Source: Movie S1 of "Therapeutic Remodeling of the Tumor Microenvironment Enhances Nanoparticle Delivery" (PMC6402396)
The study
The authors implant GL261 mouse glioma cells, with or without GFP, into the brains of C57BL/6 mice and image the living brain by two-photon microscopy through a transparent cranial window. They study the tumour's blood vessels and extracellular matrix, and test antibodies against VEGFR-2 (DC101) and TGF-β1.

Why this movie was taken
The text cites Movies S1 and S2 together in the basic description of brain tumour vessels, before the antibody treatments. The file has no descriptive caption, so which of the two it is, and the exact field, are not certain. Going by the paper's other intravital images, green should be GFP-labelled tumour cells and red the vessels, labelled with a fluorescent dextran; the movie itself does not state this. Single panel, 301 frames. The printed clock runs from 0 to 231 s, about 0.77 s per frame if evenly spaced. No scale bar.

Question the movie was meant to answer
What is blood flow like in the vessels of this field during the recording?

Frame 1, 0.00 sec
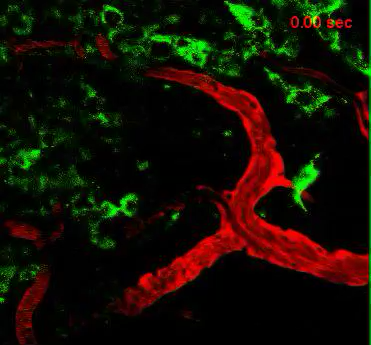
Blood is running through a branching vessel in a living mouse glioma. If the labels follow the paper's other images, fluorescent dextran fills the plasma and GFP marks the tumour cells. Red cells exclude dextran, so they appear as dark gaps in bright plasma, and their motion reports flow. Normally, pressure differences drive blood through the network, and resistance at each branch sets its share of plasma and red cells. Tumour vessels often have irregular calibre and uneven flow, which can limit the delivery of oxygen and drugs. The recording asks how steadily each branch is perfused.

At the start, the vessels are filled and the large one contains blood cells. Lengthwise dark streaks in its curved trunk and right-hand limb suggest cells moving quickly in parallel streams, smeared by the scan. The left-hand limb is mottled instead, so its cells are probably slower or more crowded; one frame cannot give speed or direction. A bright, cell-poor pocket lies at the mouth of a small side branch, which reaches a lone tumour cell and seems to reappear faintly beyond it, perhaps passing beneath. Other tumour cells cluster away from the large vessel. The surrounding tissue stays dark, so no obvious dextran leak is visible yet.

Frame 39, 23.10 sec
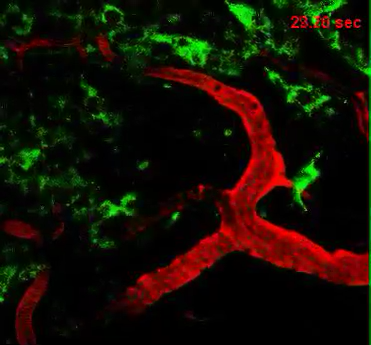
Blood keeps moving through the large vessel, while some of its contents stay put. The lengthwise streaks in the trunk and right-hand limb blur and return, as expected if red cells are replaced between frames. Neighbouring frames seem blended, so the smoother texture now need not mean slower flow. The left-hand limb stays mottled; that alone does not establish slow flow.

Two dark, cell-sized spots in the upper trunk hold their places across much of this interval. Passing red cells could not do so, so they are probably leukocytes held at the wall, or endothelial nuclei bulging into the lumen. At the fork, a cell-rich lane keeps reappearing beside the thin left-hand branches. These may feed the fork, with their blood running alongside the main stream before mixing, but direction is still unresolved.

The pocket at the small side branch stays bright and cell-poor, so few red cells appear to enter it; plasma there could be slow or recirculating. The tumour cells hold position, and no dextran leak appears.

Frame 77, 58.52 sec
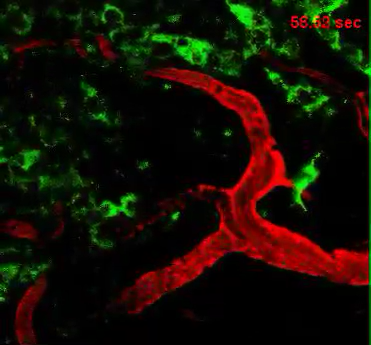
Blood from separate branches is probably converging at the fork and flowing side by side without mixing. By 58 s, a thin plasma-bright line separates the cell-rich lane by the thin left-hand branches from the trunk's dark, cell-rich core, and another borders the left-hand limb. Simulations of merging microvessels show a cell-poor zone at the tip where two streams join (PMC4735796), and such a zone can trail downstream as a line. The lines run into the fork from the corners between branches, so blood probably drains out through the right-hand limb. That favours a venule, though no cell was tracked directly.

A dark, roughly cell-sized notch forms at the trunk wall just above the side-branch pocket: that stretch of wall is bright until about 38 s, cut by a dark wedge at 46 s, and the wedge then stays. A leukocyte lodging there would look like this, but a small focus shift onto a bulging endothelial nucleus could too.

Both dark spots in the trunk persist, although passing streaks make the lower one, at the bend, hard to see in single views. The side-branch pocket stays plasma-bright, and no dextran leak is evident.

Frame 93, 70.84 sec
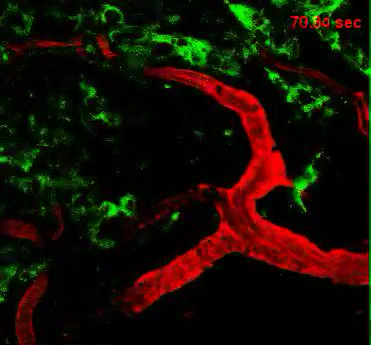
Flow continues, with two streams still joining at the fork, but their boundary fluctuates. The plasma-bright line beside the thin left-hand branches blurs at about 65 to 67 s and is clear again by 69 s. Its return fits separate streams whose red-cell content varies. The trunk's core pales and darkens rather than steadily deepening, and by 71 s it is bright again above the fork.

In the last view the left-hand limb turns about a quarter brighter within one frame while its edges stay where they were, so it probably now carries more plasma and fewer red cells.

A cell-sized dark spot occupies the corner between the left-hand limb and the thin branches at about 67 to 69 s and is gone by 71 s. It may be a cell briefly held in the slow flow there. The recently formed notch above the plasma-bright pocket darkens further.

The upper-trunk and bend spots both remain, so neither has been swept off. The thin branch's changing beads suggest red cells spaced by plasma. No leak is evident.

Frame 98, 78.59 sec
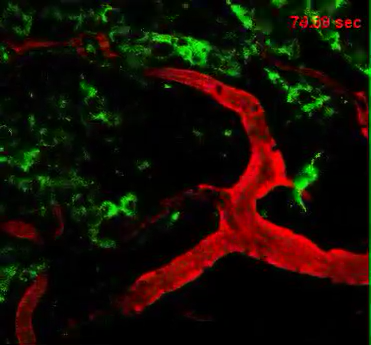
Red cells are reaching the fork in uneven batches, so the streams meeting there keep changing in cell content while flow continues. A dark, cell-rich patch crosses the trunk above the plasma-bright pocket, clears, then reappears and extends toward the pocket's inner edge. The pocket itself stays bright, so the main stream still mostly bypasses it. Below, two dark lanes with a plasma line between them sharpen briefly, then blur. Fewer cells, mixing or frame blending could explain this, so the blur alone does not mean slower flow.

The smaller vessels show similar turnover: a dark gap at the mouth of the thin left-hand branch fills with plasma, and the capillary beside the right-hand tissue changes from a hollow outline to separate bright segments.

The upper-trunk spot, the bend spot and the wall notch hold position, fitting adherent leukocytes or endothelial nuclei. Faint dextran beyond the lone tumour cell probably marks the side branch continuing beneath it, since it remains compact rather than spreading like a leak.

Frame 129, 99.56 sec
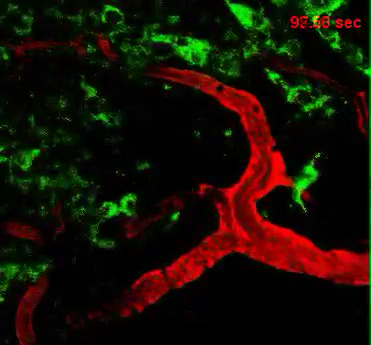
Blood from the trunk and the thin left-hand branches again flows side by side through the fork. Their plasma-bright boundary is weak at first, returns by about 86 s and remains in the later views, which favours persistent streams with fluctuating red-cell content over lasting mixing. By 99 s, a second plasma line splits the trunk's dark core beside the pocket, so red cells there travel in at least two lanes. A bright layer also follows the wall just downstream of the pocket; the side branch may be adding cell-poor plasma, though no inflow is directly visible.

The left-hand limb keeps discrete, cell-sized mottling, which probably means slower flow than in the streaked trunk. A narrow dark band crosses it at 99 s, perhaps a row of cells, but it appears only once and could be a scan artefact, so it does not show a blockage.

The capillary near the right-hand tissue regains its hollow outline, suggesting cells in its core. The upper-trunk and bend spots remain fixed, and no leak is evident.

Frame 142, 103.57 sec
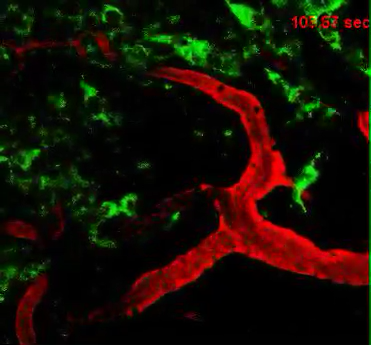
Blood keeps flowing through all three large limbs, but the streams at the fork remain variable. The plasma line between trunk blood and blood from the thin left-hand branches weakens, sharpens by about 103 to 107 s, then gives way to several faint lanes in a dark fork by about 108 s. More red cells arriving from the left could cause this, but a focus shift could too.

A shift is likely in the last view: parts of the upper-right tumour cells disappear along with the thin vessel beside them, while the nearby capillary changes from a hollow outline to a short, filled segment. Brain motion explains this better than vessel closure.

The narrow band across the left-hand limb is gone within a second or two, so it was not a lasting blockage. The thin branch's beads keep changing, consistent with passing red cells. Both trunk spots stay fixed, so whatever forms them resists the flow. The pocket stays plasma-rich, and no leak is evident.

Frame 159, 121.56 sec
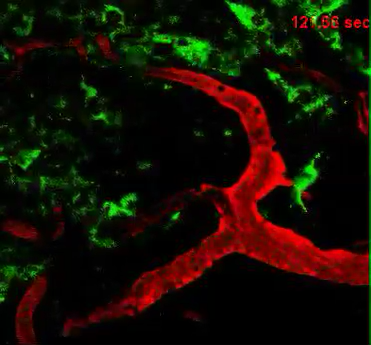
Blood keeps flowing through the fork, and the streams from the trunk and the thin left-hand branches separate again after the last dark, multi-lane view. By about 115 s the trunk's red cells form a dark core, bounded by plasma, that curves into the right-hand limb; within a few seconds this blurs into fine mottling, so the layering still comes and goes with red-cell content.

A shallow dark dent begins to form in the pocket's outer wall, just above the side-branch mouth: dextran at that edge has dropped by about half at 115 s and keeps falling. A leukocyte may be lodging in the slow plasma there, or an endothelial nucleus may be coming into focus.

The left-hand limb becomes cross-banded at 115 to 117 s. Crowded red cells could produce this, although scanning moving cells could also create bands. At about 121 s its far, narrow end looks plasma-filled in a single view, which could be plasma or a depth shift.

The thin upper-right vessel is back by about 111 s, and the nearby capillary regains its hollow outline, supporting a focus shift over closure. A dark patch below the bend may be passing cells or a stretch dipping out of focus; both trunk spots remain, and there is no obvious leak.

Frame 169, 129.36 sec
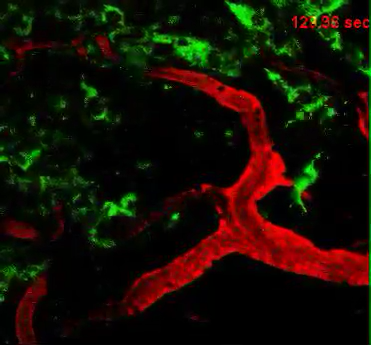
Red cells keep streaming through the trunk, and by about 124 s they gather again into a dark core with plasma along both walls. The core curves past the side-branch pocket into the fork, pales, splits into several lanes by about 128 s, then returns as one ribbon. Such repeated recovery fits continuing flow with a fluctuating red-cell supply, not a lasting change in speed. The pocket stays plasma-bright throughout, so the main stream still bypasses it.

At about 124 s, the thin upper-right vessel briefly appears bright and joined to the nearby capillary, while the left-hand limb's narrow end fades. These opposite changes favour a small depth shift over plasma entering one vessel and leaving the other, and suggest that the thin vessel and capillary are connected.

At the end, the trunk below the bend looks darker and slightly narrower, probably from more red cells plus brain motion during the scan; one view cannot establish constriction. The upper-trunk spot remains fixed, and no leak is evident.

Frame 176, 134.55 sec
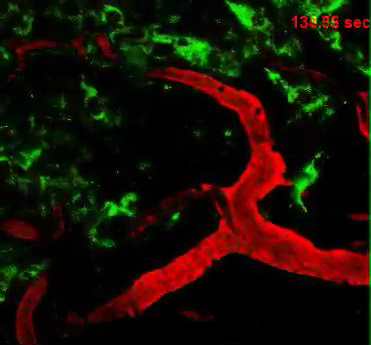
A plasma-rich surge probably enters the left-hand limb at the end of this interval. At about 134 s the limb brightens by roughly a third within one or two frames and its mottling becomes finer, while its edges stay within a pixel, the trunk's brightness does not change, and the GFP of nearby tumour cells shows no step. A shift in depth should have altered those too, though a tilt confined to the lower tissue is not excluded. The limb's narrow end, a short vessel below it and a short segment beyond the lone tumour cell gain dextran at the same moment.

Blood from the thin left-hand branches keeps joining the trunk stream at the fork without mixing at once. By about 131 s a plasma line splits the dark flow, and by 134.5 s a narrow, cell-rich lane from the thin branches' mouth is a sharp ribbon beside a paler trunk core, so each stream's red-cell supply probably varies independently.

Both trunk spots have crept along the wall toward the fork by more than half their diameter since the first half minute, while the lumen edges there barely moved. Crawling leukocytes fit this better than endothelial nuclei. The trunk below the bend has regained its brightness, and no leak is evident.

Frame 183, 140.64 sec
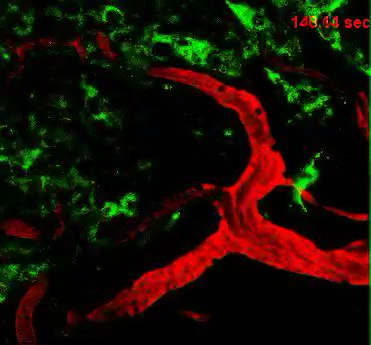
Plasma appears in the side branch beyond the lone tumour cell, making it visible as one long, thin capillary. No dextran was seen along it for the first 134 s; then a far segment appears, lengthens toward the tumour cell within a frame, and by about 136 s joins a brighter stub beside that cell. The change takes under 2 s, while the GFP of the adjoining tumour cell shows no matching step. The capillary may therefore be starting to carry plasma, apparently from its far end, and cell-poor plasma arriving this way would help explain the pocket; a sloping vessel rising into focus would look similar and is not excluded. It drops back to its far end in one view at about 138 s, when tumour-cell GFP also dips, so that loss is probably brain motion. A narrow gap that follows may be a passing red cell or a stretch out of focus.

The left-hand limb stays about a third brighter than before, and the right-hand limb is slightly brighter too, as expected if it drains the left-hand limb.

The trunk's red cells sort into several lanes, and by 140 s two dark ribbons separated by plasma curve into the fork. The dent in the pocket's outer wall is now clear. No leak is evident.

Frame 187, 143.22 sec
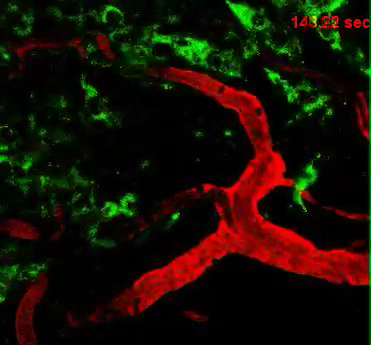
Red cells in the trunk form one broad, smooth core in place of two narrow ribbons, and the core curves past the pocket into the right-hand limb. A plasma-bright layer lines the inner wall of that curve, while the plasma line beside the thin left-hand branches persists, so the two inflows still run side by side. By 143 s the core is paler and finely mottled, probably because different red cells fill each view, although frame blending could also smooth the lanes.

The surge in the left-hand limb starts to wane: the limb and its narrow end dim but stay brighter than before 134 s. The capillary beyond the lone tumour cell keeps its plasma signal yet thins while its gap stays in place. A freely passing red cell would have moved on, so that stretch probably lies out of focus or holds a stalled cell.

The pocket remains plasma-rich, both trunk spots and the dent in the pocket wall persist, and no leak is evident.

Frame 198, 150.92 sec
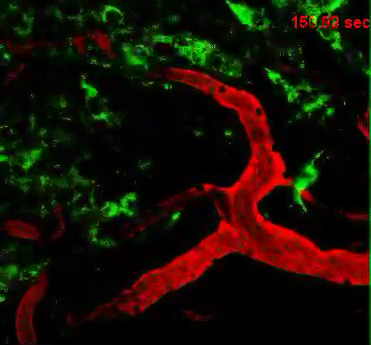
Red cells in the trunk are renewed so fast that each view shows a fresh arrangement: two or three dark lanes at about 145 to 147 s, one broad core by about 149 s, then paler, fine mottling. The lane pattern shows almost no resemblance from one view to the next, so the cells are replaced in well under a second and these views are separate samples rather than one slow sequence. What does persist is the plasma line setting off the lane by the thin left-hand branches, so both inflows continue. Heartbeat and breathing in mice are too fast to follow at this rate and could contribute to the variation.

The left-hand limb keeps dimming toward its earlier level, as a passing plasma-rich surge would. The capillary beyond the lone tumour cell still carries dextran, though its gap widens more than a single stalled cell could explain. By about 152 s the upper-right and upper-left vessels fade while GFP changes in tumour cells near the trunk's far end. Blood flow would not alter GFP, so that brief loss is probably brain motion. The pocket remains plasma-rich, and no leak is evident.

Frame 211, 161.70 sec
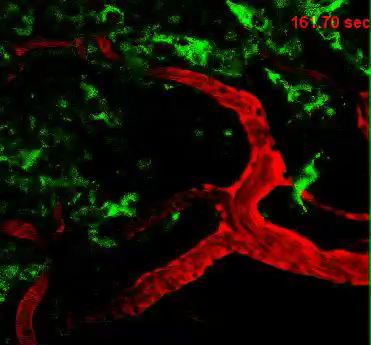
The plasma-rich surge in the left-hand limb is over by about 161 s: the limb is back to its earlier brightness, and its narrow end and the short vessel below it have faded with it. The episode lasted about 27 s with the limb's edges steady, so a passing change in plasma and red-cell content explains it better than brain motion. The capillary beyond the lone tumour cell does not fade with them. Its missing stretch begins to return by about 153 s, is patchy for several seconds, and by 161 s links the cell to the far segment, so the branch probably continues to carry plasma; brief stalling remains possible.

Red cells in the trunk appear in lanes, as a smoother core at about 157 s, then in finer mottling. At 161 s the core is dark and sharply separated by plasma from a ribbon curving out of the thin left-hand branches, so both inflows continue. Plasma beads now line the lower thin branch, probably between cells passing in file; less frame blending may sharpen them.

The bend spot has crept a little more than its own diameter since the first half minute. The upper-trunk spot is harder to separate from nearby streaks, which does not establish detachment. The pocket remains plasma-rich, with no evident leak.

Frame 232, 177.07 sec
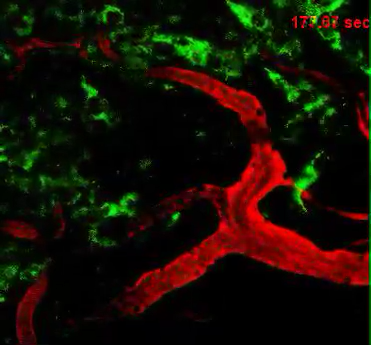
The dark patch in the trunk just below the bend deepens sharply in single views, probably through brain motion. It darkens at about 165 s, clears by 167 s and returns at about 178 s; both times a GFP speck beside the trunk fades while faint GFP appears on the opposite side. Red-cell traffic would not move GFP. A fainter shadow persists between these moments, so this stretch may dip partly out of focus.

The same reasoning applies to brief losses in the side branch: at about 167 s its capillary nearly vanishes as the lone tumour cell's lower process blurs, then both return within about 2 s, arguing against closure.

Flow itself continues. The trunk shows two lanes, a broad core or a narrow ribbon in different views, while the left-hand inflow remains partly separate.

The bend spot now holds still after its earlier creep, and the upper-trunk spot, visible again at about 167 to 169 s, creeps a little further toward the fork. Leukocytes crawling on the wall can pause in this way. A similar spot persists near the left-hand limb's narrow end, perhaps another adherent leukocyte or a nucleus. No leak is evident.

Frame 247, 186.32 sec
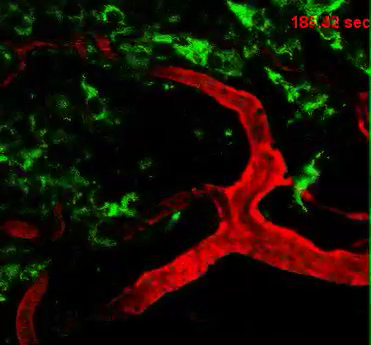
Red cells in the trunk keep turning over as they flow: in different views they form a broad core at about 180 s, fine lanes at 182 to 183 s, and by 189 s on the printed clock a dark core curving past the pocket. Plasma borders both sides, so the left-hand inflow still stays mostly separate.

The dent in the pocket's outer wall, just above the side-branch mouth, has become a distinct dark, rounded body by about 185 s and stays put. A leukocyte lodged in the slow plasma there fits, as does a bulging endothelial nucleus. The pocket is otherwise plasma-bright, so obstruction is not shown.

The patch below the bend lightens by 180 s as the GFP speck beside it returns, supporting brain motion. By 188 s the upper-right vessel fades while nearby tumour cells change outline, so focus is shifting there. The left-hand limb brightens abruptly only in the last view at 189 s, its edges steady, so a brief rise in plasma is possible. The bend spot stays put, and no leak is evident.

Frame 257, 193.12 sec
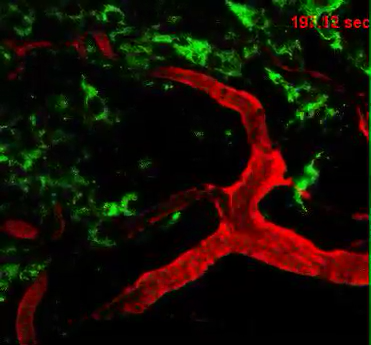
Red cells keep streaming through the fork while both inflows continue. Two dark lanes enter the fork at about 191 s on the printed clock; later views show a broader, mottled core at about 193 s, one curved ribbon near 195 s, and a dark patch at the fork by 197 s. The cells are replaced between views, so these are samples of an uneven red-cell supply. The plasma line beside the thin left-hand branches weakens and returns, so layering still explains this better than lasting mixing.

The capillary beyond the lone tumour cell nearly vanishes by 191 s as that cell's lower process dims, returns at 193 to 194 s, then shortens again. As it shortens, the left-hand limb's narrow end lengthens and the upper-right vessel shows more clearly. These opposite changes favour brief brain motion over interrupted perfusion.

The rounded body above the side-branch mouth stays put despite that motion, consistent with a lodged leukocyte or bulging nucleus. The bend and upper-trunk spots remain, the pocket stays plasma-rich, and no leak is evident.

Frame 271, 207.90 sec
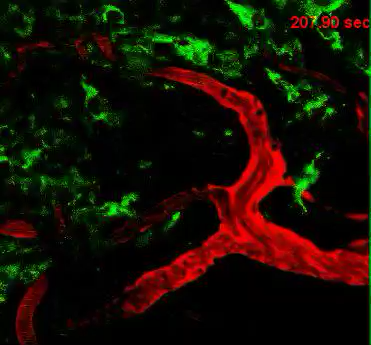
Red cells in the trunk are renewed from view to view while both inflows keep running. The dark patch at the fork gives way to a plasma line beside the thin left-hand branches by about 199 s. The trunk carries two lanes at about 202 s, and at 206 s a dark core bordered by plasma. At 208 s two fine dark ribbons follow the curve past the pocket, while the left-hand stream continues as a separate lane well into the fork. This view is less blended, so similar lanes may have been smoothed out in the preceding frames.

The wall notch above the pocket appears as a round, cell-sized dark body with a faint dextran rim that stays put in most views. That fits an adherent leukocyte or a bulging endothelial nucleus better than a simple kink in the wall. The bend and upper-trunk spots remain, now hardly moving.

The capillary beyond the lone tumour cell lengthens and shortens again as the left-hand limb's narrow end fades, probably from brain motion. The pocket stays plasma-rich, and no leak is evident.

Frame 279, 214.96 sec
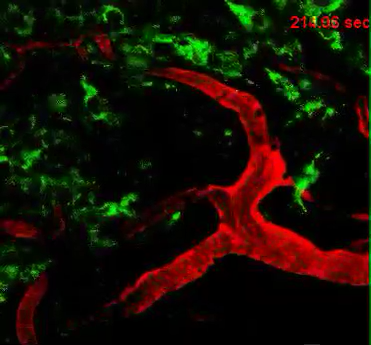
Red cells in the trunk keep turning over while both inflows continue. Two fine ribbons are replaced within about 2 s, and at about 210 to 212 s the cells form a narrow dark core that hugs the curve past the pocket, with plasma along both walls. By 214 s the trunk shows paler, fine mottling, yet a plasma line still sets off the lane from the thin left-hand branches. The inflows therefore stay distinct while the trunk's red-cell content fluctuates.

At about 210 s the upper-right vessel again joins the nearby capillary, then fades within a second or so, supporting the connection suggested at 124 s. By 214 s the upper-left capillary looks more continuous while the one beyond the lone tumour cell shortens, which favours a depth shift over rerouted blood.

The upper-trunk spot fades in that same view, so detachment is not shown. The bend spot, the rimmed body above the pocket and the rounded body at the pocket's outer wall hold position. The pocket stays plasma-rich, with no evident leak.

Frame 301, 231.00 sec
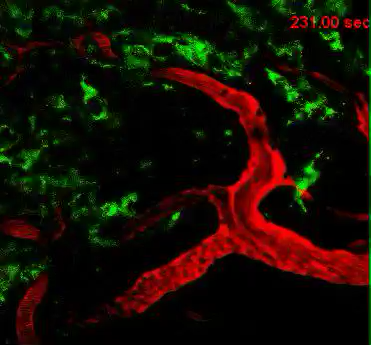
Blood is still flowing at the end of the recording, and its two inflows remain separate. The trunk's red cells appear as a dark core at about 217 s, fine curved ribbons at about 228 s and one broad core at 231 s, set off by a sharp plasma line from the left-hand lane well into the fork. That last view is less blended: the right-hand limb shows elongated streaks and the left-hand limb separate, cell-sized gaps. Flow is probably slower on the left, though the direction of scanning relative to flow could also change cell shape, and no speed was measured.

The patch below the bend darkens again and the rimmed body above the pocket loses its outline. The neighbouring GFP speck persists this time, so passing cells could contribute as well as brain motion.

The two trunk spots have ended a little over one diameter closer to the fork than in the first half minute, consistent with leukocytes crawling on the wall. The neck of the fork has also widened gradually, by about a sixth, and carries a thick plasma layer on its inner curve; slow dilation or a slow change of depth could explain this.

Overall, perfusion looks continuous but uneven, with a plasma-rich pocket, no lasting blockage shown and no evident leak over 231 s.

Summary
Blood flows through a branching vessel, probably a venule, in a living mouse glioma. The bright lumen is presumably dextran-labelled plasma, and red cells exclude the dye. Two inflows, from the trunk and the thin left-hand branches, appear to meet at the fork and drain through the right-hand limb. A plasma line between them flickers from view to view but persists throughout, as expected when merging streams stay layered. The trunk's red cells appear as lanes (140 s), one broad core (149 s, 231 s) or fine mottling (214 s); these patterns hardly carry over between views, so the cells are replaced in under a second. At about 134 s the left-hand limb brightens by about a third for some 27 s, and a capillary beyond the lone tumour cell becomes visible within 2 s and stays visible. GFP shows no matching step, so plasma arriving is at least as likely as a depth shift. Brief losses of small vessels (138 s, 167 s, 191 s) coincide with GFP changes and are probably brain motion. Two dark, cell-sized spots creep along the trunk wall toward the fork, and dark bodies form at the wall above the side-branch pocket (about 46 s) and at its outer wall (from about 115 s). The pocket stays plasma-rich, and no dextran leak is evident.

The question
Flow looks continuous but uneven. Red cells turn over completely between views in the trunk, fork and right-hand limb, with no lasting blockage. Flow in the left-hand limb is probably slower and its plasma content varies; the side-branch pocket receives few red cells. The movie answers partly. The views at 0, 99, 140 and 231 s show the streaks, lanes and plasma lines best. No red cell was tracked, so direction rests on stream layering and speed is unmeasured. Frames about 0.77 s apart, most smoothed by video compression, are too slow to follow fast cells or the heartbeat. Slow depth drift and brain motion leave perfusion of the small capillaries uncertain, and a faint leak could be lost in the black background.

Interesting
1. The two dark spots in the trunk move about one cell diameter toward the fork by about 160 to 178 s, then nearly stop, while the vessel wall hardly moves. Crawling leukocytes fit best; in mouse brain venules they crawl about 49 µm in 30 min, with or against the flow (PMC9128835). The movement is fairly sure; the identity is not, and a nucleus or a depth effect is not excluded. In vivo labelling with anti-CD45 and a nuclear dye would decide.

2. The capillary beyond the lone tumour cell is invisible for 134 s and then visible to the end. It may have begun to carry plasma, supplying dye and perhaps nanoparticles but little oxygen, and feeding the cell-poor pocket. The abrupt appearance is clear; its cause is a guess. Fast line scans along the capillary within depth stacks would separate reperfusion from a focus shift.

3. Trunk and left-hand blood stay layered at the fork, so a drug or cell entering by one inflow may keep to one side downstream. Layering is likely, the consequence speculative. Line scans across the fork during a brief dye bolus would show whether the streams mix.

